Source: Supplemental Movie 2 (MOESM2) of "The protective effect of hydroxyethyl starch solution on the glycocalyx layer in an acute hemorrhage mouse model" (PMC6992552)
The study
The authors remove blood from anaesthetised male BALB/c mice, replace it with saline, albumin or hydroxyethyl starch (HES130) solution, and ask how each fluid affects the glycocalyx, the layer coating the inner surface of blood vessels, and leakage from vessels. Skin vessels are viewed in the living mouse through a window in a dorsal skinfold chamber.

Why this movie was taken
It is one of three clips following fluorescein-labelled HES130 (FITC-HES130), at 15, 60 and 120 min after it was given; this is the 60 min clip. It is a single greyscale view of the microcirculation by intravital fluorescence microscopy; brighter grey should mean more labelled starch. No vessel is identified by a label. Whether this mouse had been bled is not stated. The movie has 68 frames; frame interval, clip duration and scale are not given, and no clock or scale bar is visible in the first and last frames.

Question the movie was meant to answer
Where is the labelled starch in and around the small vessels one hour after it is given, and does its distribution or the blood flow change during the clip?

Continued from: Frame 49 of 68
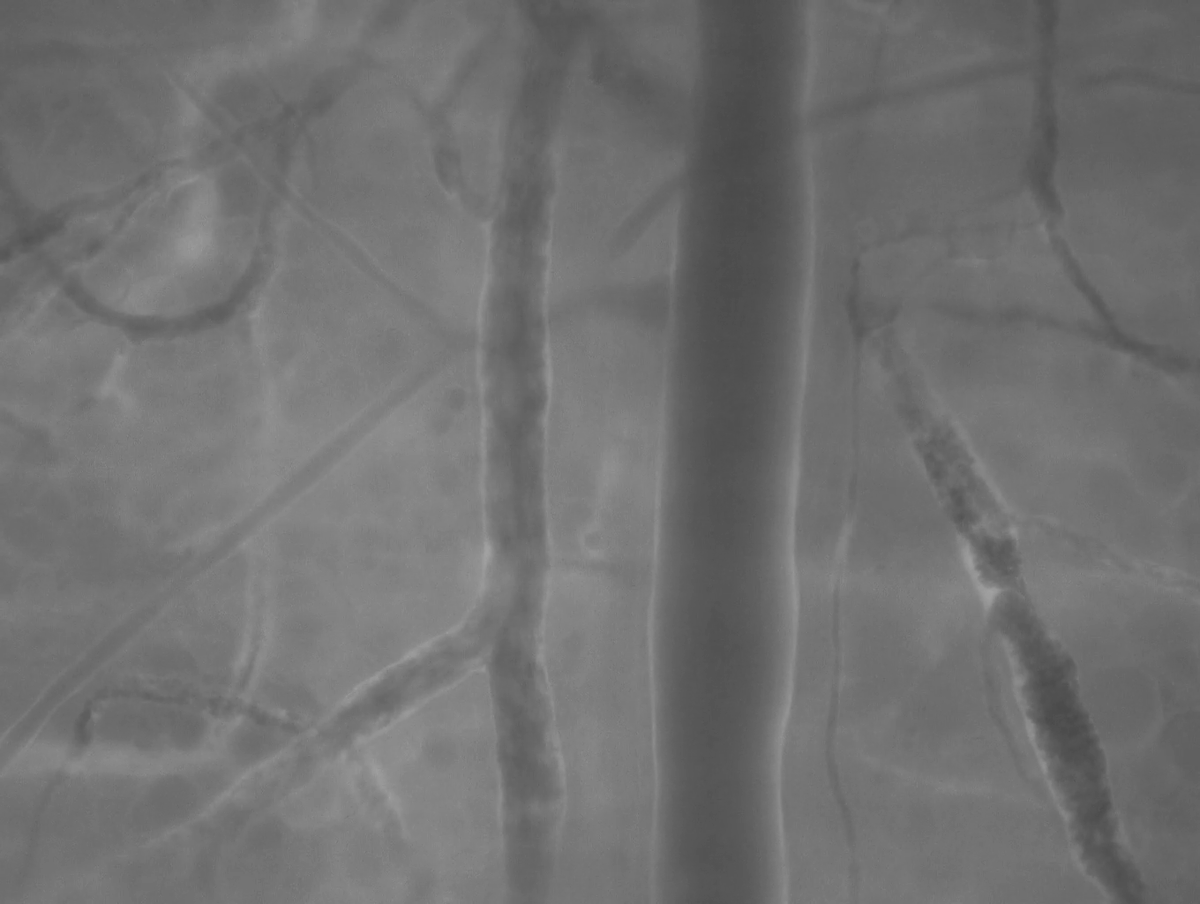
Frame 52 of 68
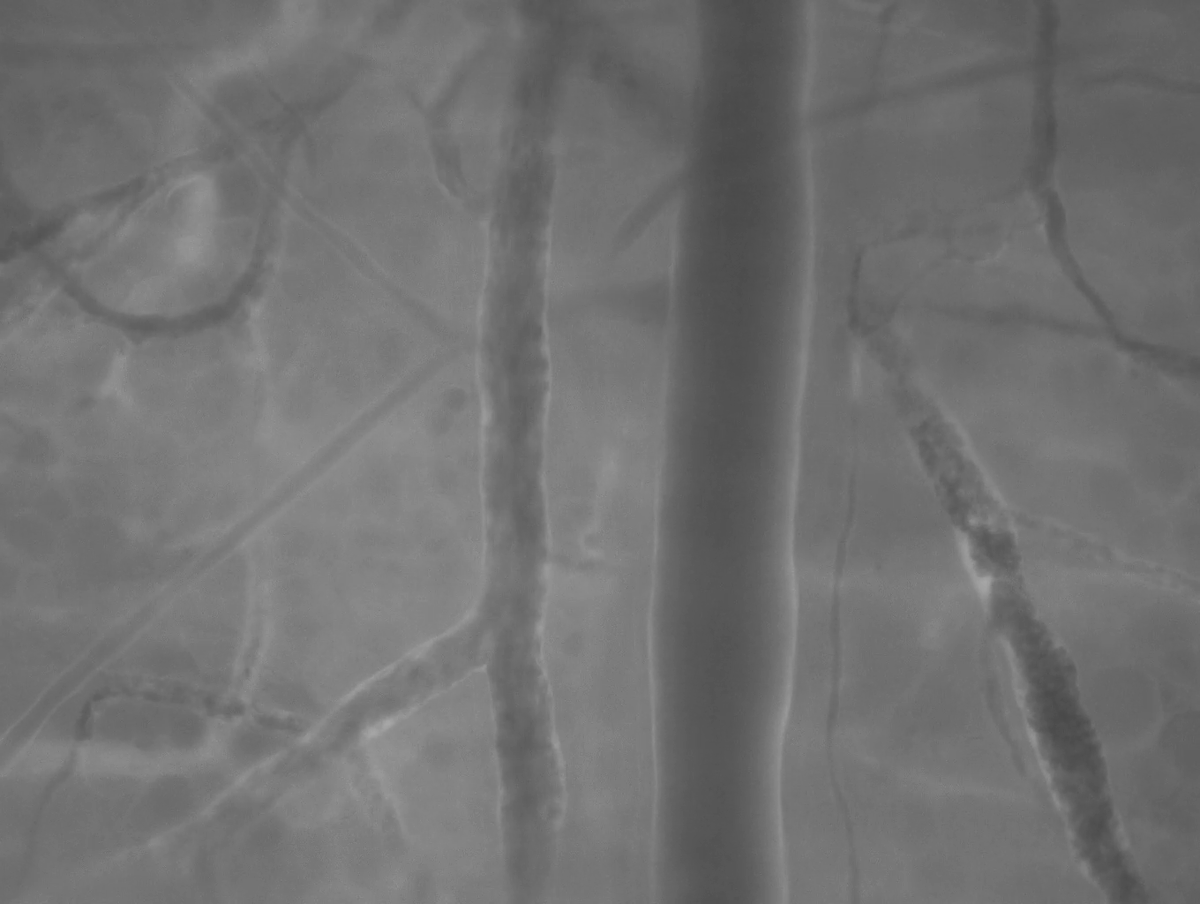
The thread-like capillary has carried its second pale gap almost to the oblique vessel's upper end, with red cells following unbroken behind it. The gap's climb repeats the first one's route, so pressure across this capillary has stayed favourable. The bright stretch is still best explained by FITC-HES130-labelled plasma.

Two other channels also drain. In the slender branch, the dark cluster below the fork slips toward the mid-sized vessel, spreads out and largely clears, which again supports a venous role. In the lower link, the red-cell column retreats from the wide-vessel side until only a short train remains beside the mid-sized vessel. This repeats the earlier clearing and makes flow into the mid-sized vessel more likely than back-drift.

The side branch becomes paler and mottled as its red-cell content falls. A bright spot on its lower margin, near the small channel below, is probably labelled plasma at that opening, where this channel empties into the branch, though a brief leak cannot be excluded. The oblique vessel's grain moves slightly faster toward the tip, its waist still pale, and no wider halo forms.

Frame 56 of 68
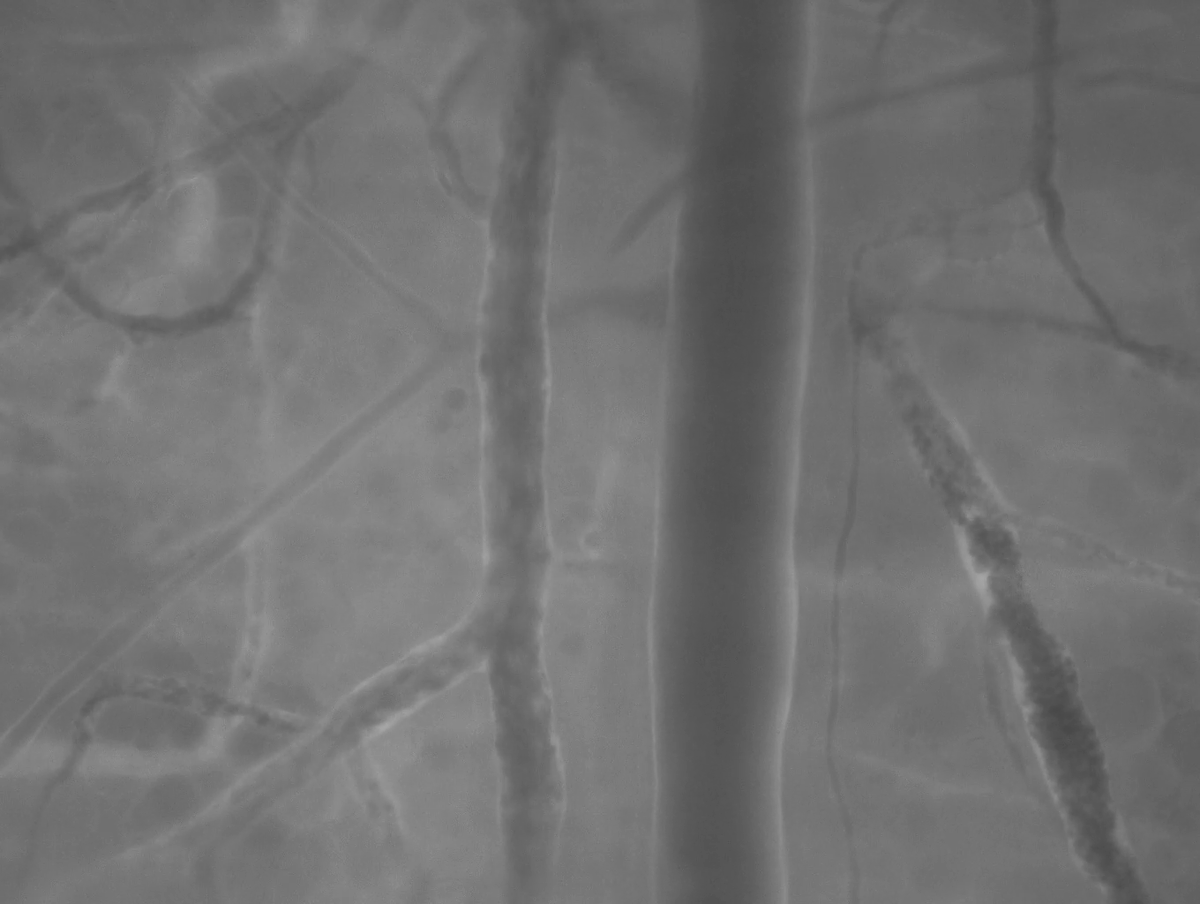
The thread-like capillary has delivered its second plasma-rich gap to the oblique vessel's tip, and red cells now fill its visible length without a break. Two complete passages by the same route show sustained perfusion. The bright plasma then appears in the hooked channel, whose limbs pale, so blood leaves the tip that way. Red cells again gather at the junction as they follow it, joined by the oblique vessel's own cells creeping up from below.

Red cells also return elsewhere: the looping vessel's upper limb regains a continuous dark column, and dark segments reappear in the small channel below the side branch. The lower link holds a somewhat longer train beside the mid-sized vessel, but its direction is not clear this time. The side branch becomes fuller, then mottled again, as its supply fluctuates.

The bright spot on the side branch's lower margin weakens without spreading. That favours passing FITC-HES130-labelled plasma over a leak, and no new halo forms around the vessels.

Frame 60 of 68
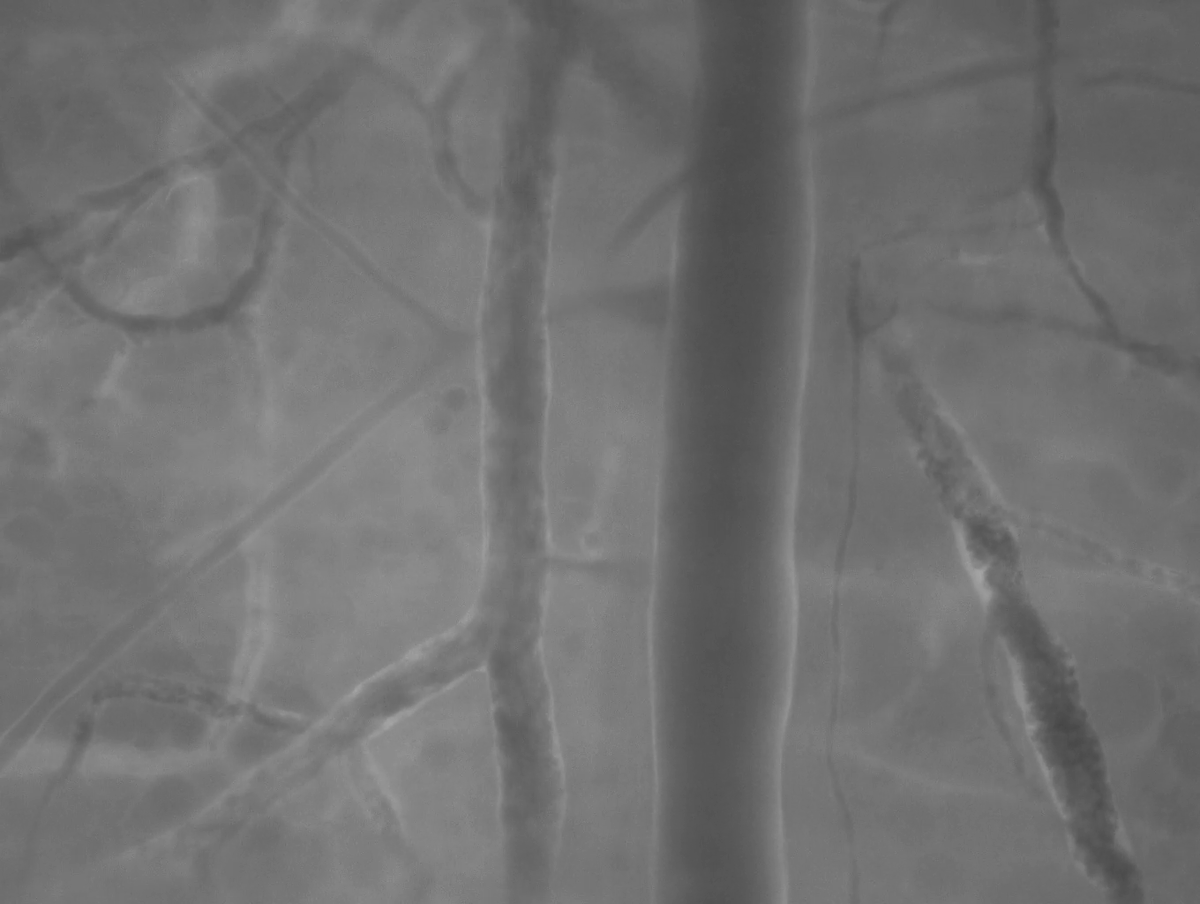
Red cells are again being shared out unevenly while perfusion continues. The slender branch's left arm, toward the looping vessel's network, refills, and a more continuous column now extends down the stem almost to the mid-sized vessel. This is another train in the expected venous order. The lower link also fills from the mid-sized vessel back to the widest one, but its direction remains open. Meanwhile the capillary rising from near the side branch loses most of its dark chain.

At the oblique vessel's upper end, the gathered cells disperse, leaving a narrow forked column and a pale tip, so this build-up was temporary too. At its waist the long-standing pale notch begins to fill with red cells, while the plasma-rich blood above it creeps toward the tip. Dark cells return to the hooked channel's lower limb. The thread-like capillary stays filled without a new gap.

A small bright patch in the hooked channel moves outward along its lower limb from the tip. It is probably the labelled plasma that came up the thread-like capillary, still inside the lumen, not leakage. Elsewhere FITC-HES130 forms no new halo.

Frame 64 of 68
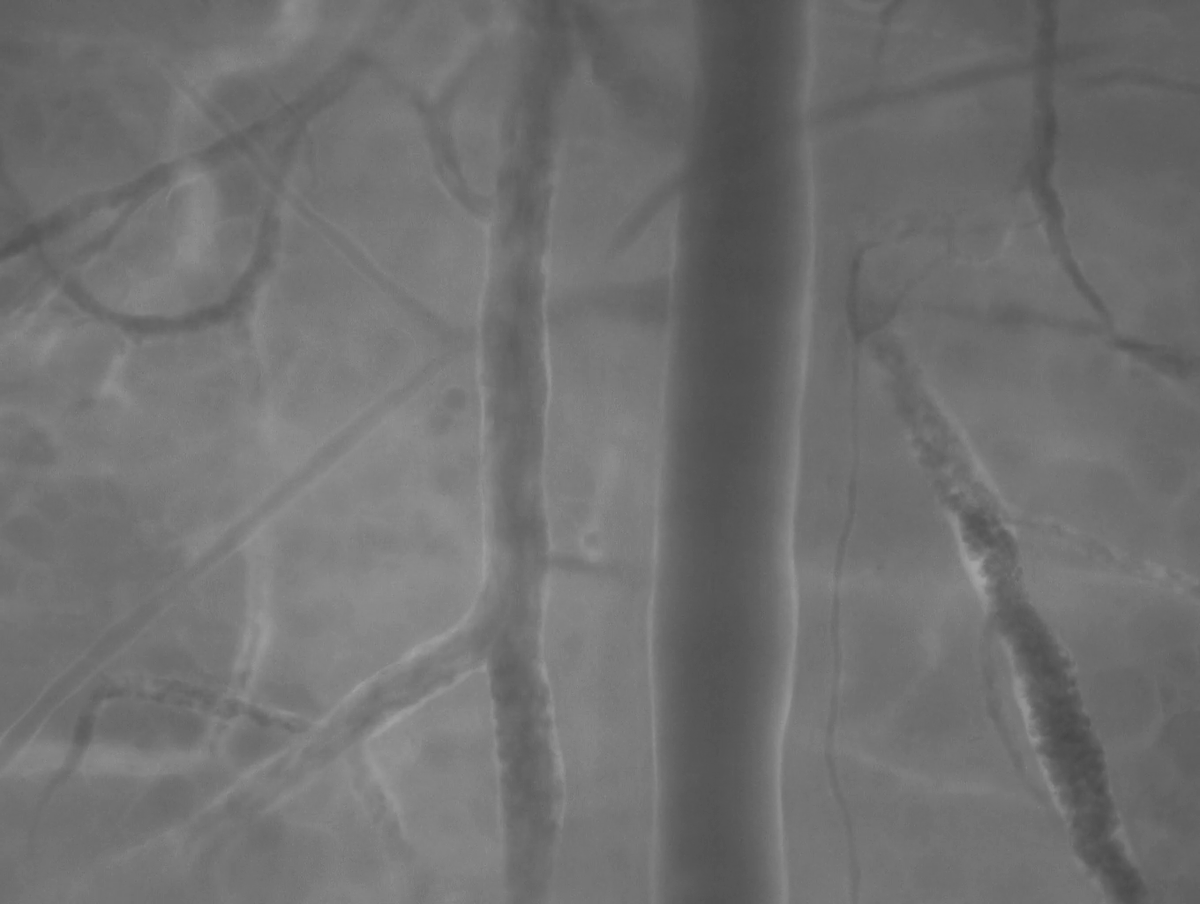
Blood keeps flowing, with red cells still delivered in batches. The slender branch now carries a more continuous column through its left arm and stem to the mid-sized vessel, extending the train that was filling it. The side branch passes from mottled to a more even core between pale margins, so its cell-rich supply has returned. In the lower link, red cells thin toward the widest vessel but remain beside the mid-sized one. This repeats the earlier pattern and modestly supports drainage into the mid-sized vessel.

Red cells again join the hooked channel to the oblique vessel's tip, while the bending vessel beyond it opens a pale break, probably a passing plasma stretch like the earlier one. In the oblique vessel, cell-rich blood continues to close the pale notch at the waist as the paler stretch moves up toward the tip. The thread-like capillary stays filled.

The bright patch in the hooked channel travels on toward the bending vessel as it fades, without spreading sideways. This confirms labelled plasma within the lumen and argues against leaked FITC-HES130. No new halo forms.

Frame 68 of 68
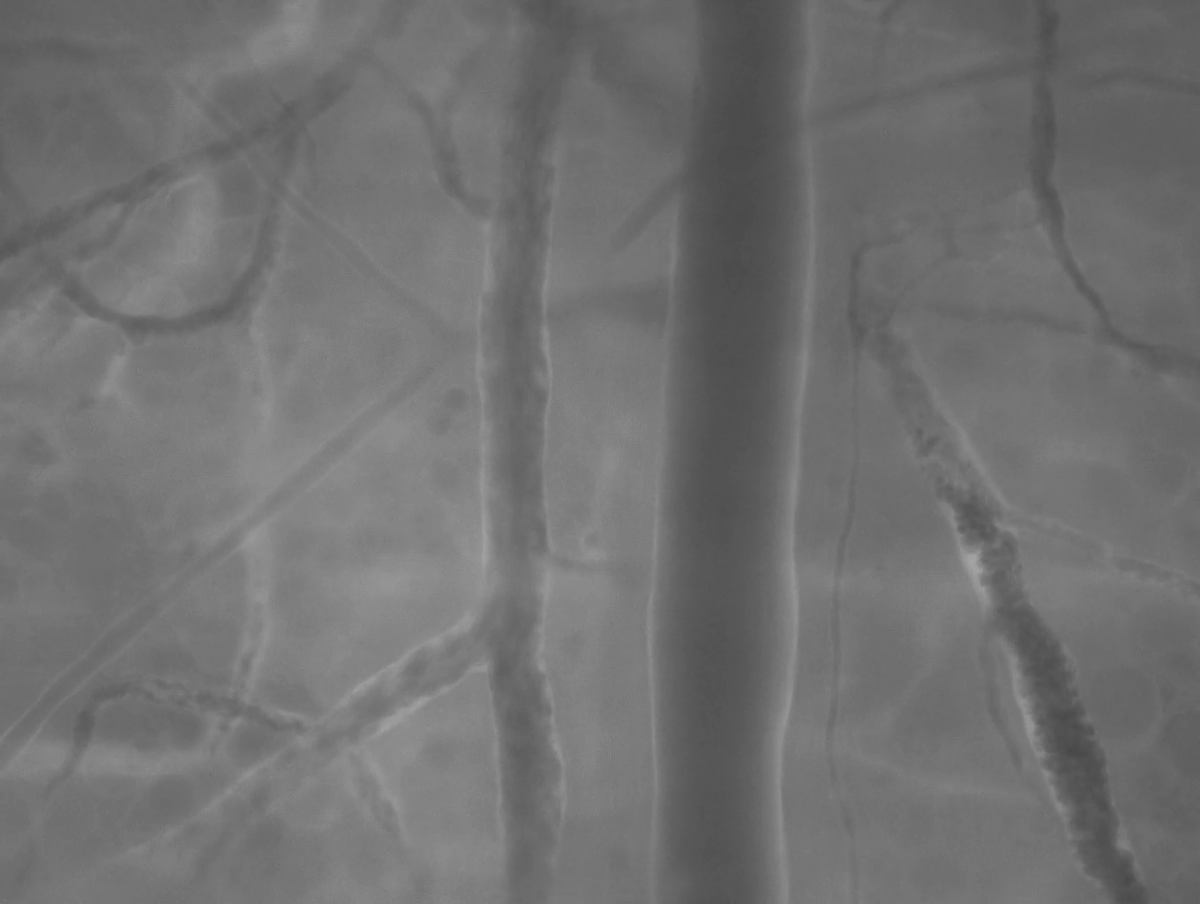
Plasma-rich blood is now reaching the oblique vessel's upper end: its narrow upper stretch pales, leaving an outlined lumen with small dark clumps above the dense column. This pale stretch was carried up from the waist, where the feeder had earlier supplied few cells, and denser blood has since filled the waist behind it. The oblique vessel is therefore slow but perfused. Its cells part at the waist, moving to the tip above and the other way below, so it links neighbouring vessels and does not collect blood from the tip.

The slender branch's far arms grow paler while red cells remain dense near the mid-sized vessel, again the venous order. The side branch becomes mottled, and the bending vessel closes its pale break, another transient plasma stretch.

FITC-HES130 forms no new halo. Across the clip, perfusion persisted with fluctuating red-cell supply. Mobile bright gaps favour starch still circulating at one hour, but without a pre-dose frame, earlier leakage and glycocalyx state remain unknown.

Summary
In living mouse skin, red cells and plasma share a branching network whose endothelium limits the loss of large molecules. Times can only be given as frames. Perfusion persisted throughout, but the smallest vessels received red cells in batches. Flow converged on the mid-sized vessel: the side branch, the small channel below it and the slender branch (frames 25–35, 52, 68) drained into it, so it is probably a collecting venule. Two pale gaps climbed the thread-like capillary to the oblique vessel's tip (frames 13–24, 43–53) and passed on into the hooked channel (25–31, 55–64). The oblique vessel was slow but not stalled. Its cells parted at the waist, creeping to the tip above and the opposite way below, at less than a tenth of the mid-sized vessel's step per frame, and a fine feeder brought blood in at the waist. A plasma-rich notch opened there (frames 32–56), then moved tipward as cells returned. The widest vessel kept its calibre and a smooth lumen, compatible with fast flow. Uneven sharing of red cells at branch points probably explains much of the fluctuation.

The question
The movie answers this partly. Some FITC-HES130 is probably still in circulating plasma: bright gaps move within capillary lumens, and bright margins line larger vessels. Margins could include wall-bound starch; in a related mouse study FITC-HES130 lay on the inner vessel wall in groups not given HES130 (PMC9870981). White cells and optical edge effects could contribute. Distribution shows no sustained change within the clip: no halo spreads, and local bright patches move on or fade (frames 39, 56, 64). The 15 and 120 min clips show the same field. Lumens of the larger vessels were nearer tissue brightness at 15 min and clearly darker by 60 min, fitting loss of label from plasma, though red-cell content and camera settings may differ. Tissue brightness also fell from clip to clip, giving no sign of growing accumulation if settings were unchanged. Without a pre-dose frame, slow or earlier leakage and glycocalyx state cannot be judged. Flow continues with no evident overall rise or fall, although red-cell density in the lower oblique vessel rises steadily. Absolute speed is unknown.

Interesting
1. The oblique vessel's flow divides at its waist throughout this clip, whereas its whole visible length ran away from the tip at 15 min and toward the tip at 120 min. It may bridge vessels at nearly equal pressure, so small pressure shifts reverse it. I am confident of the directions, but unsure of the cause or whether its granular cells are aggregated. Continuous imaging with pressure or diameter records would test this.

2. Bright gaps recur in one capillary (frames 17 and 49). They could be plasma sorted at an upstream branch, or plasma held up around a white cell. I am confident that the gaps move, but only moderately confident of their content. A separate leukocyte label and imaging of the upstream branch would distinguish these.

3. A straight, forked strand shows no cell turnover here, but at 15 min it has paired bright walls like other vessels, and at 120 min its stem can be traced beneath the mid-sized vessel to the widest one. It is probably a fast-flowing branch of the widest vessel rather than a nerve. The widest vessel is about a quarter narrower at 120 min than at 60 min while the mid-sized one barely changes, so it may be an arteriole that constricted. Confidence is moderate; a smooth-muscle label and labelled red cells would test it.

